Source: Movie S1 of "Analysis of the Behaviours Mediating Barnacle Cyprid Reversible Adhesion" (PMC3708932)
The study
Cyprids, the final larval stage of barnacles, walk over immersed surfaces on paired antennules, each with an adhesive antennular disc on its third segment. The authors use high-magnification light microscopy and high-speed photography to examine how live Semibalanus balanoides cyprids attach to and detach from surfaces.

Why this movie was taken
It records an antennule during the first phase of an exploratory footstep. One wild-caught, untreated cyprid was placed in each seawater-filled chamber with clean, unmodified polystyrene surfaces. Single greyscale panel, inverted microscope, 60x objective, no fluorescent marker. Animals could be filmed on the chamber base or walls; this view appears to be a side profile, with the surface probably the vertical line left of centre (not labelled). Capture was at 500 frames per second; the caption gives the sequence as about 1 s, so the 106 frames in the file are probably a subsample (about 10 ms apart if evenly spaced; not stated). No clock or scale bar. The depth of field is very shallow.

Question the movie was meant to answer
How do the antennule and its disc move and change shape, if at all, as they meet the surface during a step?

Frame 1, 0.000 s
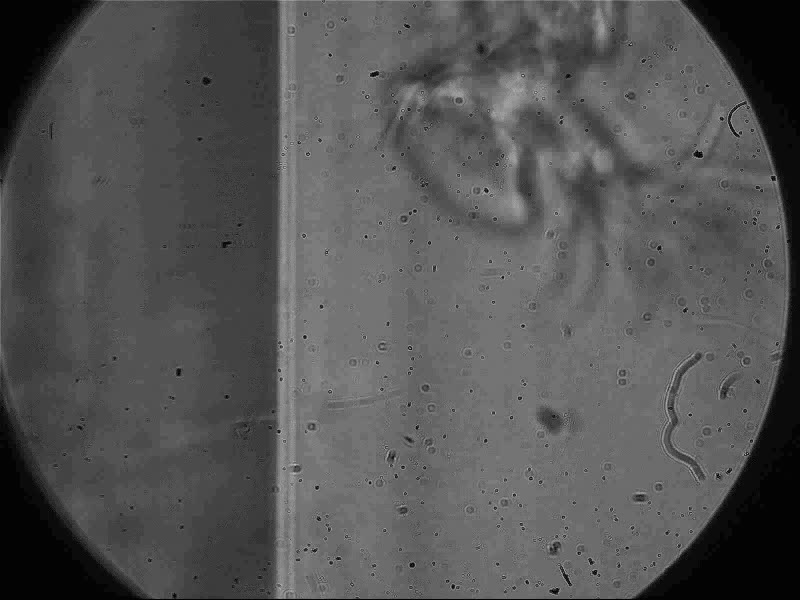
A barnacle cyprid is holding an antennule in open water, clear of the polystyrene, so no adhesive contact is visible yet. The cyprid does not feed and has limited reserves for finding a permanent settlement site. It tests surfaces by walking on two jointed antennules, moved by muscles. Other work shows that the third segment ends in an adhesive disc covered in fine cuticular villi, fringed by a flap-like velum and ringed by radial setae, while the small fourth segment projects from its side and carries two groups of setae (PMC9254672). A proteinaceous temporary adhesive supplies the disc. Each foot must therefore grip firmly, gather information and then release.

The movie probes the approach and placement: whether the disc arrives flat or tilted, and whether it changes shape on meeting the surface.

Here the broad, rounded lobe nearest the wall is probably a distal part of the antennule, perhaps the third segment, and a wide water gap separates it from the surface. The fine filaments fanning out from the limb's far side and tip are probably setae, though I cannot assign them to a segment. The limb lies outside the shallow focal plane, so its blurred outline cannot show the disc face, velum or villi. One frame also cannot tell whether the limb is already reaching or still poised.

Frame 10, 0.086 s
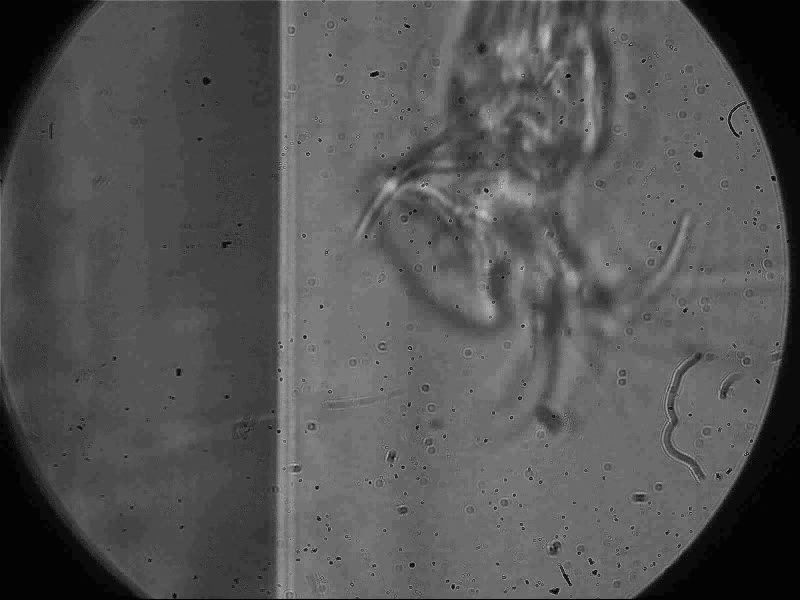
The cyprid is now reaching: it extends the antennule mostly along the polystyrene and only slightly toward it, slowly at first and faster after about 0.05 s. The rounded distal lobe keeps roughly the same outline and oblique tilt as it advances, so the foot is being carried as a unit, probably by movement at more proximal joints or of the body itself.

A stout, lengthwise-striated shaft follows it into view, probably the second segment, whose striations may be muscle or tendon. The lobe fits the third segment, with its blunt face angled between the wall and the direction of travel. The filaments on the far side are more likely setae of the small fourth segment, held away from the wall.

Fine setae at the wall-side corner of the lobe now lead toward the surface and may touch first, but water still separates them from it. The limb is also entering focus, so its crisper edges are not evidence of a shape change.

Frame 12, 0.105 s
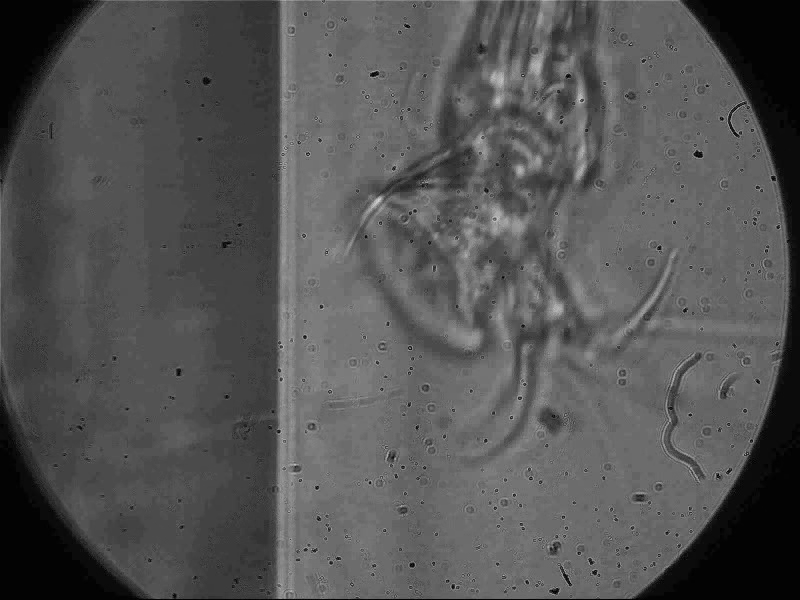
The cyprid now steers the foot toward the polystyrene as well as along it. The third segment's approach speeds up, and its leading setae have closed roughly a fifth of their gap, though neither they nor the disc has touched. The second segment moves in the same direction, so movement further up the limb, or of the body, still supplies much of the reach.

The foot no longer moves purely as a unit. The disc's free end and the presumed fourth segment advance together, about half as far again as the wall-side corner, so the whole foot is tipping by two or three degrees. The fourth segment's longer setae curve ahead and toward the wall, as they already did when they first came into focus. Any swing of their own beyond this tipping is slight, so it gives no clear sign that muscles at the small joint are acting. Carried this way, sensory setae come nearer the surface before the disc lands.

The disc's blunt face stays convex and oblique, turning only slightly toward parallel. Concentric curved lines between the second and third segments are probably folded joint cuticle, newly resolved by focus.

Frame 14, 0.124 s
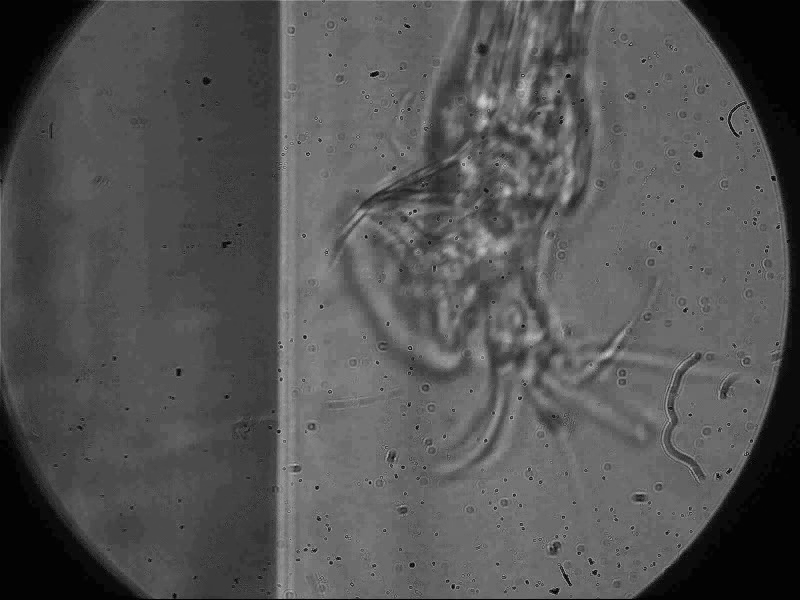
The cyprid continues to lower the foot and now turns the third segment slightly as it approaches, so the disc's face comes a few degrees closer to parallel with the polystyrene. The wall-side corner advances along the surface less than the opposite end of the disc, while the far side of the second segment's distal end presses forward over the joint. This suggests flexion between the second and third segments on top of the continuing reach, although a small roll of the limb through the focal plane could mimic part of it.

The leading setae have closed about another fifth of their remaining gap, but neither they nor the disc has touched, so the turn cannot come from the foot pushing against the wall. The presumed fourth segment now travels mostly with the lobe, its setae splayed widely and the curved pair still swinging wallward. That spread probably samples a broad area, though sharper focus reveals some of it. The face remains convex, with no deformation before contact.

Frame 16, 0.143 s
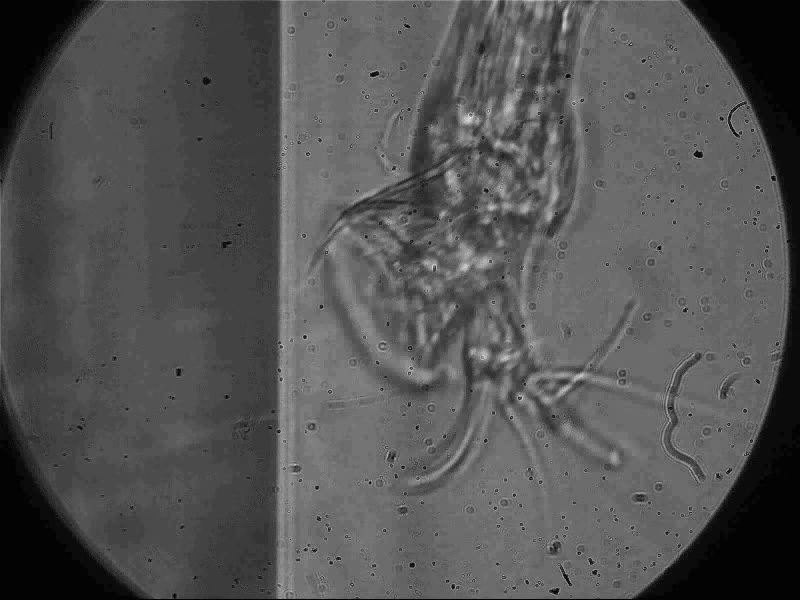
The cyprid now sends the foot toward the polystyrene at least as fast as along it, so the long reach is becoming a placement movement. The leading setae have closed roughly half their remaining gap and the disc's nearest edge about a third, at a fairly steady rate with no braking yet. Neither has touched, and the setae show no bending that would signal contact.

The second segment swings toward the wall along with the third, so more proximal joints or the body probably drive most of this descent. The third segment continues its slight turn toward parallel. Its far side and the fourth segment advance more than the wall-side corner, which stays in the lead. If that tilt persists, one edge of the disc will land first.

The disc face remains smoothly convex. The fourth segment keeps its setae splayed, and the curved pair keeps its shape as it is carried closer, so its earlier independent swing has largely ended. The clearer gap beside the disc probably reflects improving focus.

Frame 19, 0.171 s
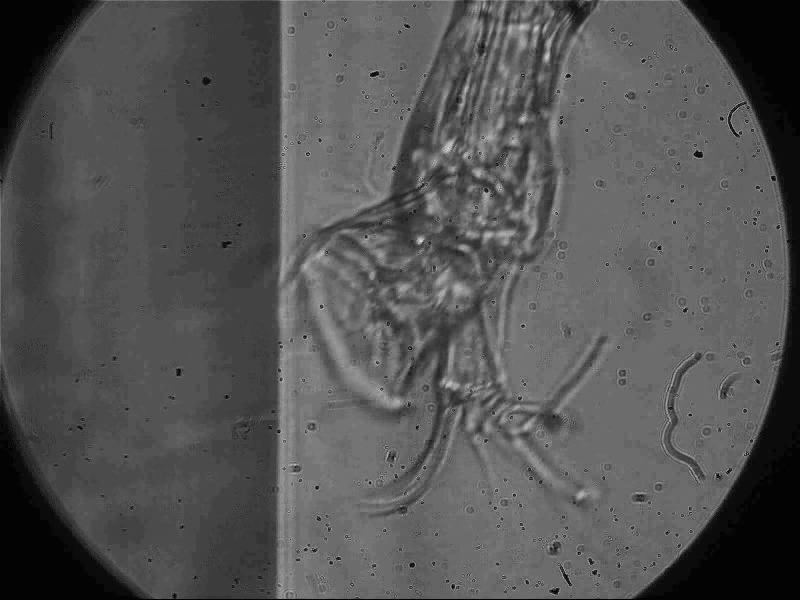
The cyprid's leading setae reach the polystyrene ahead of the disc, probably making the foot's first contact at about 0.16-0.17 s. Their tips now meet the surface line, although its bright edge hides any small gap or bending. If they are mechanosensory, they could report the surface before the adhesive disc commits.

The disc is still separated by water, its nearest edge having closed about half its remaining gap. That approach seems somewhat slower than before, perhaps from muscular control, drag or water squeezed from the narrowing gap.

The third and fourth segments turn together a few more degrees toward parallel, the disc's opposite end approaching faster than its leading corner while the second segment lags this rotation. This supports flexion at the second-third joint, with the setal contact a possible pivot late on. The disc face looks straighter, but it has nothing pressing on it, so muscle action or a change of focus or viewing angle is likelier than flattening by the surface.

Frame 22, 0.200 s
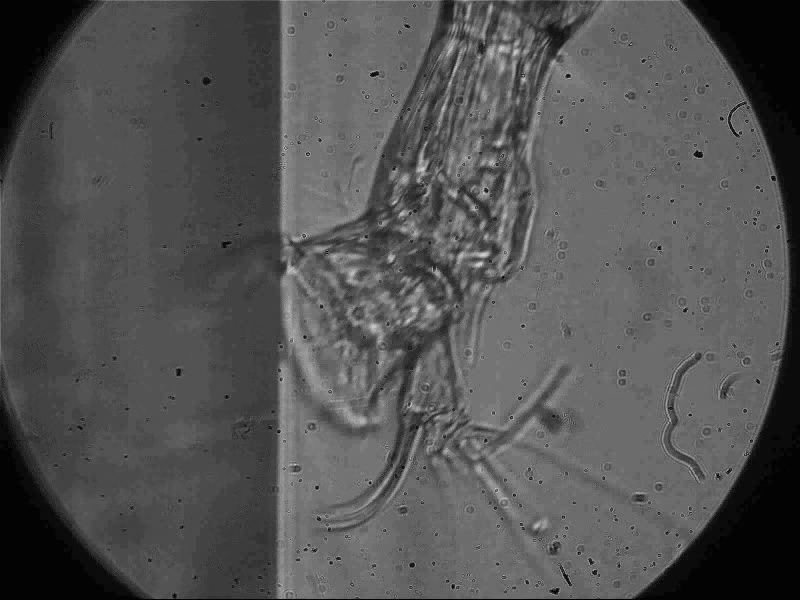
The cyprid now lands the foot edge first: the wall-side corner of the disc reaches the polystyrene at about 0.19 s, roughly 20 ms after its leading setae. That corner then slows almost to a stop, while the opposite end keeps approaching at a steady rate, still with a wedge of water beneath it. The foot is therefore pivoting about its landed edge, turning several more degrees toward parallel.

The second segment also keeps pressing wallward, so limb or body drive probably combines with flexion at the second-third joint to roll the disc down. Closing from one edge would let water escape ahead of the contact rather than trapping it.

The face beside the corner now lies almost along the surface, and the rest curves away. This could be soft cuticle beginning to conform, or simply a convex face rolling on; adhesion itself cannot be seen. The faint streaks beyond the surface line are probably reflected or out-of-focus setae, so the earlier setal contact time stays approximate. The fourth segment's curved setae remain clear of the wall.

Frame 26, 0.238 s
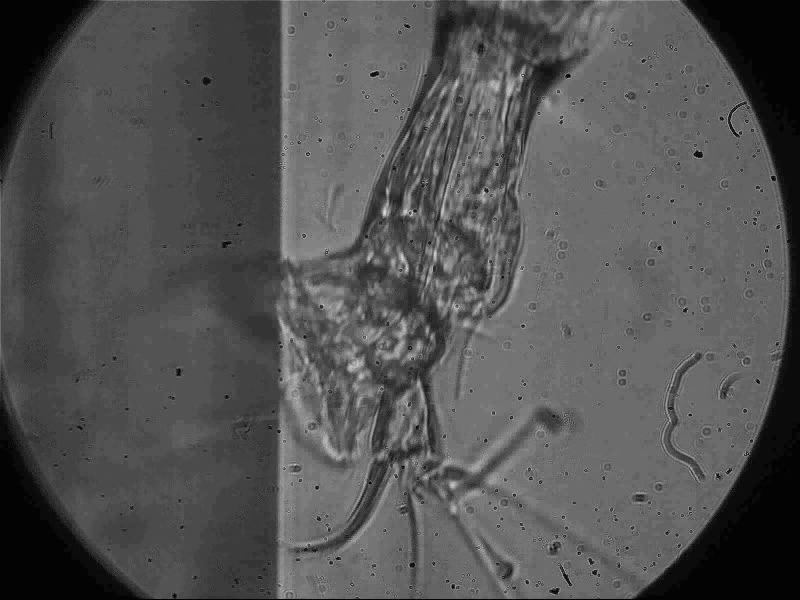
The cyprid keeps rolling the disc down but has not fixed the foot in place. The landed corner slides along the polystyrene in the direction of the step, so any grip is still too weak to stop it. This corrects my fixed-pivot reading: the edge works more like a sliding pivot. The opposite end travels only about a third farther along the surface than the corner, and it closes on the wall, turning the third segment five or six degrees nearer parallel, with that closure slowing late. Sliding is therefore the larger part of the motion.

The second segment follows and its proximal joint comes into view, so drive from further up the limb or the body still pushes the foot forward. Sliding could let the cyprid adjust its placement before adhesive contact builds, though that is a guess.

More of the face now lies close to the surface, but a water wedge remains, and rolling explains this as well as soft cuticle conforming. The fourth segment's curved setae reach the surface line at about 0.23-0.24 s, probably adding sensory contact ahead of the disc.

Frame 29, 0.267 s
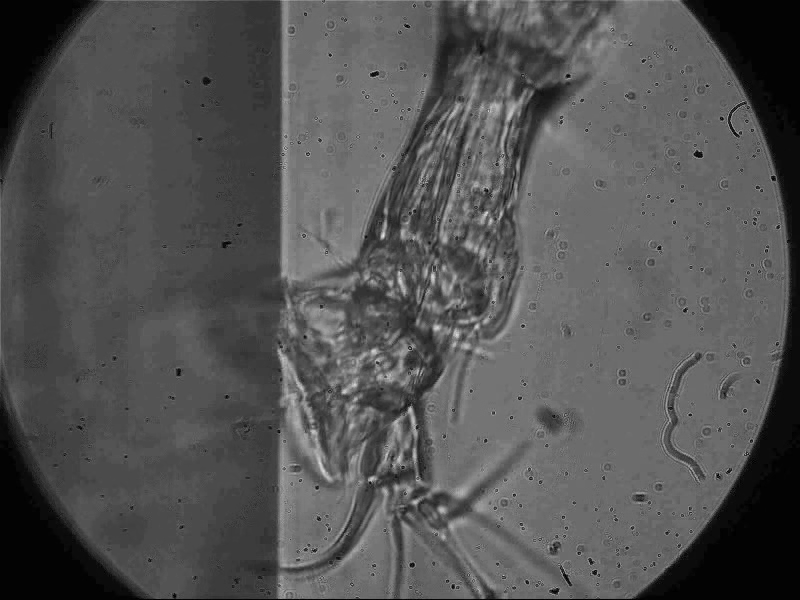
The cyprid still pushes the foot forward while its grip fails to hold, so the landed disc now slides along the polystyrene more than it rolls. The landed corner and the disc's opposite end travel almost the same distance in the direction of the step. The opposite end also moves slightly wallward, turning the third segment only about another three degrees toward parallel. The second segment and its proximal joint move the same way, so the push still comes from further up the limb or the body. Their advance appears to slow, which could mean the reach is ending or friction is building; this view cannot separate the two.

The disc's free end remains above a narrow wedge of water, so contact is still incomplete. A sharper line along its face may be the disc margin or velum coming into focus, and is not evidence of flattening. The curved setae of the fourth segment stay at the surface as the foot slides, with little change in bend, probably keeping sensory contact ahead of the disc.

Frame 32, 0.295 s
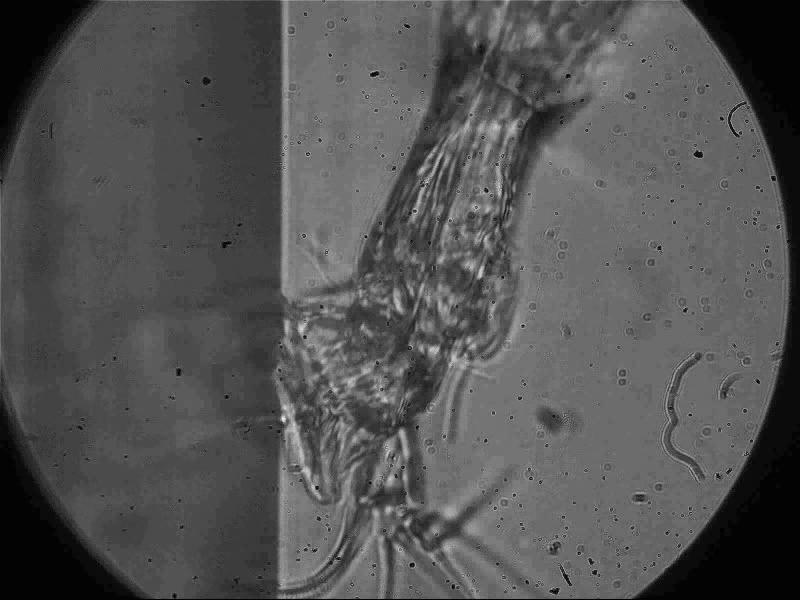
The cyprid is laying more of the disc against the polystyrene while its forward slide loses speed. The point where the disc face leaves the surface moves forward roughly twice as far as the foot itself, so close apposition is genuinely spreading toward the free end. That end also moves wallward, mostly in the first 10 ms, narrowing the water wedge without closing it.

The foot's forward steps shrink over the interval, while the second segment's proximal joint advances more evenly. That hints at growing resistance beneath the foot while the limb still pushes. Adhesive grip, friction or a thinning water film could all contribute, and none is visible directly.

The disc's free margin now looks more rounded than the straight line seen earlier. Soft cuticle or the velum may be yielding, but the limb is also shifting in focus, so this alone does not show deformation. The fourth segment's curved setae slide along with the foot, still at the surface line.

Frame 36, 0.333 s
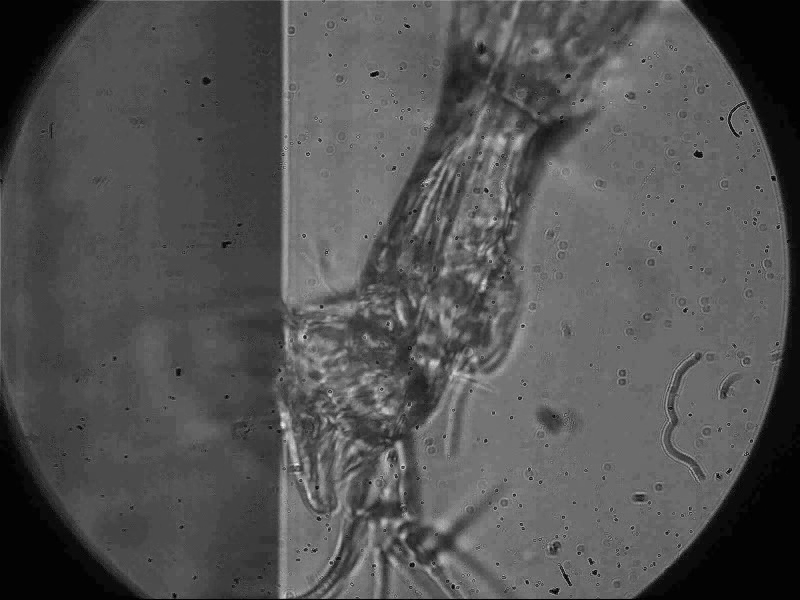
The cyprid is still easing its foot forward along the polystyrene, but the roll that was laying the disc down has nearly stalled. The disc's trailing corner, its free margin and the fourth segment all advance by similar small amounts, so the third segment translates almost as a unit. More of this movement falls in the first 10 ms, and the later steps are smaller. The foot is therefore slowing but not anchored.

The narrow water wedge persists under the free end with little change in angle, so the earlier spread of close apposition does not clearly continue. The margin also keeps its rounded outline, so nothing here shows the disc flattening.

The second segment's proximal joint advances slightly more than the foot and drifts a little away from the wall. Drive from further up the limb or the body probably continues against resistance below, though adhesion cannot be told from friction. The curved setae travel with the foot, carrying their contact region out of view.

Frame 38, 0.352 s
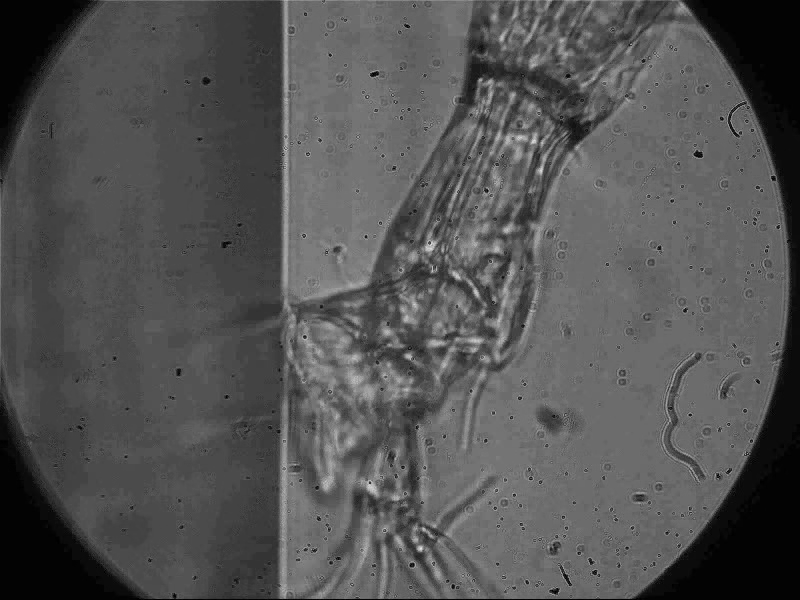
The cyprid stops pushing the foot forward and swings the limb away from the polystyrene, in a jerk spread over the last 20 ms. The second segment's proximal joint moves outward about three times as far as its distal end, so the segment swings about the placed foot. The disc's landed corner stays at the surface but slips back a little. This is the first sign that the foot may be holding against a pull, although friction or a limb simply swinging over a resting foot could look the same.

The rest of the foot is not held as well. The disc's free margin and the interior of the third segment back up by about 5% of the disc's length, roughly twice as far as the corner, and the water wedge remains, so contact is not spreading. The trailing edge of the third segment now runs as a longer, straighter slope from the corner to the second segment, which fits soft joint cuticle being drawn taut.

The second-third joint has sharpened while the margin has blurred, and the surface line shows no matching jump, so the limb itself has probably rolled or moved in depth. That could account for part of the apparent stretch and the margin's retreat, so I would not call either disc deformation.

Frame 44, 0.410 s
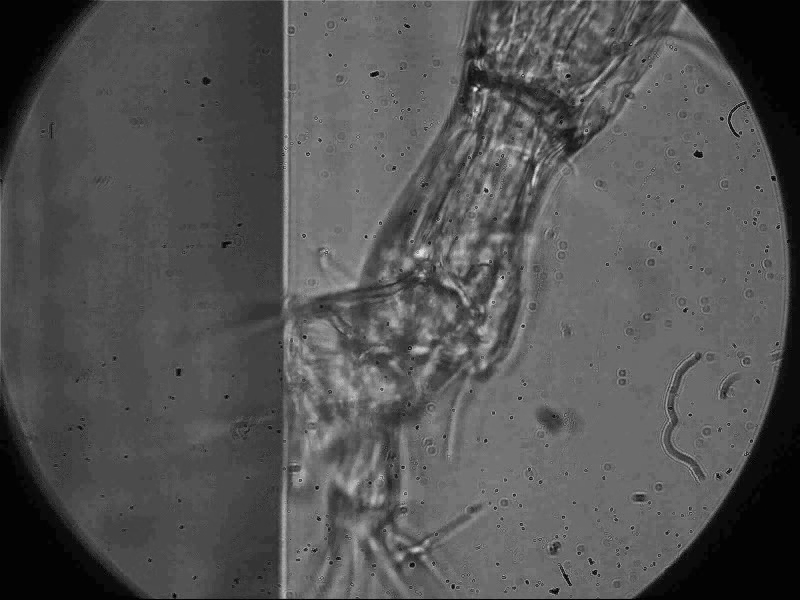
The cyprid reverses its brief outward pull and rolls the foot down again, this time around an edge that stays put. The disc's landed corner barely moves along the polystyrene, while the distal second segment, the disc's free margin and the fourth segment all swing wallward. The swing is quickest in the first 20 ms, then continues in smaller steps. That looks more like the fixed pivot I wrongly proposed at landing, although grip and simple friction still cannot be told apart.

The free margin closes roughly half its remaining gap, narrowing the water wedge until little separation is visible. The second segment's proximal joint also edges forward, so drive from further up the limb or the body is probably pressing the disc down. The outward pull therefore did not begin detachment; it may have been a test of grip or just a wobble.

The trailing slope stays long and straight, consistent with taut cuticle. The distal parts have blurred, so movement in depth may contribute, and I cannot confirm that the disc itself flattens.

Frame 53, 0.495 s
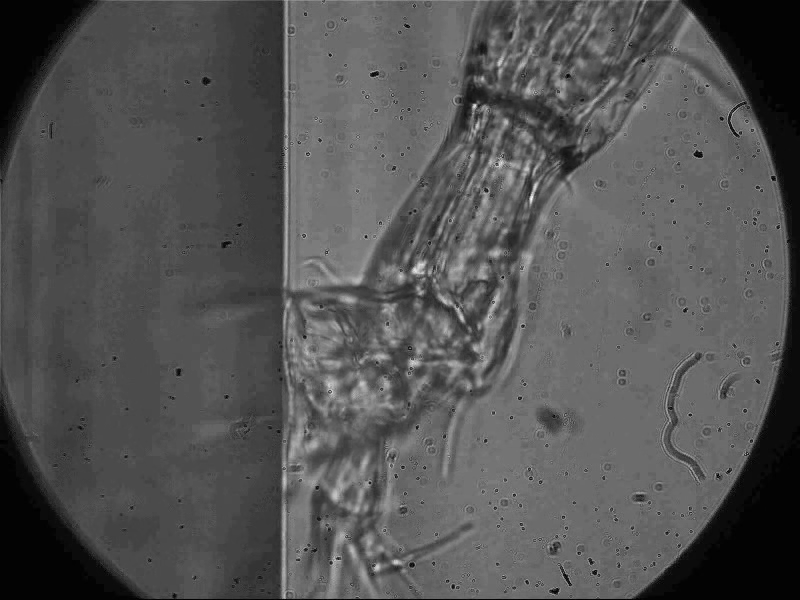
The cyprid is settling the disc closer to flat against the polystyrene, driven by a fresh forward push from up the limb. The third segment's trailing edge turns through roughly ten degrees, until it stands almost perpendicular to the surface. The second-third joint moves forward, with its quickest advance in the last 20 ms, as does the second segment's proximal joint. The fourth segment also comes closer to the wall.

The landed corner does not hold its place as it did at 0.410 s. It creeps backward along the surface by about 5% of the disc's length while the joint above it advances. Cuticle further along the disc face first retreats too, by about half as much, and is moving forward again by the end. Much of the retreat is therefore backward slip of the whole foot as it rotates, so the contact is still loose. Only the small difference between corner and face could be the trailing rim or velum spreading.

Most of the disc face now lies close to the surface, leaving at most a thin gap at the free end; sharper focus helps reveal this. A seta behind the disc folds down and then arches up again, perhaps as it brushes the surface or trailing cuticle.

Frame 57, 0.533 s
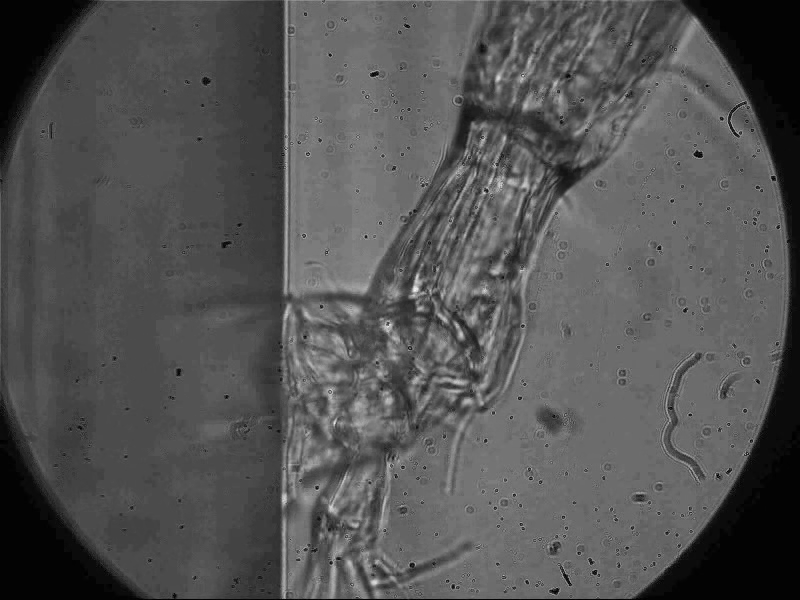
The cyprid pushes the limb forward over a foot whose trailing edge lags while the rest goes along. The second segment's proximal joint and the second-third joint advance by similar amounts. The disc's trailing corner moves only about a third as far, having ended its backward creep. The middle of the face moves about 60% as far, and the free end and fourth segment nearly keep up with the limb. The contact is therefore not anchored as a whole; resistance is greatest at the trailing edge.

The third segment's trailing edge swings from almost perpendicular to leaning slightly forward. With most of the disc face already against the polystyrene, a rigid foot could hardly turn further without lifting its trailing corner, and no lift is visible. The soft segment is probably shearing over its slower rim, and the face lengthens along the surface by about 5%, strengthening the earlier hint of deformation. Temporary adhesive or plain friction could slow the rim, and the free end rolling down onto the surface could add to the apparent length.

The joint folds and fourth segment sharpen while the seta behind the disc fades, so the limb is also shifting through focus, which adds uncertainty. Any remaining gap at the free end cannot be resolved.

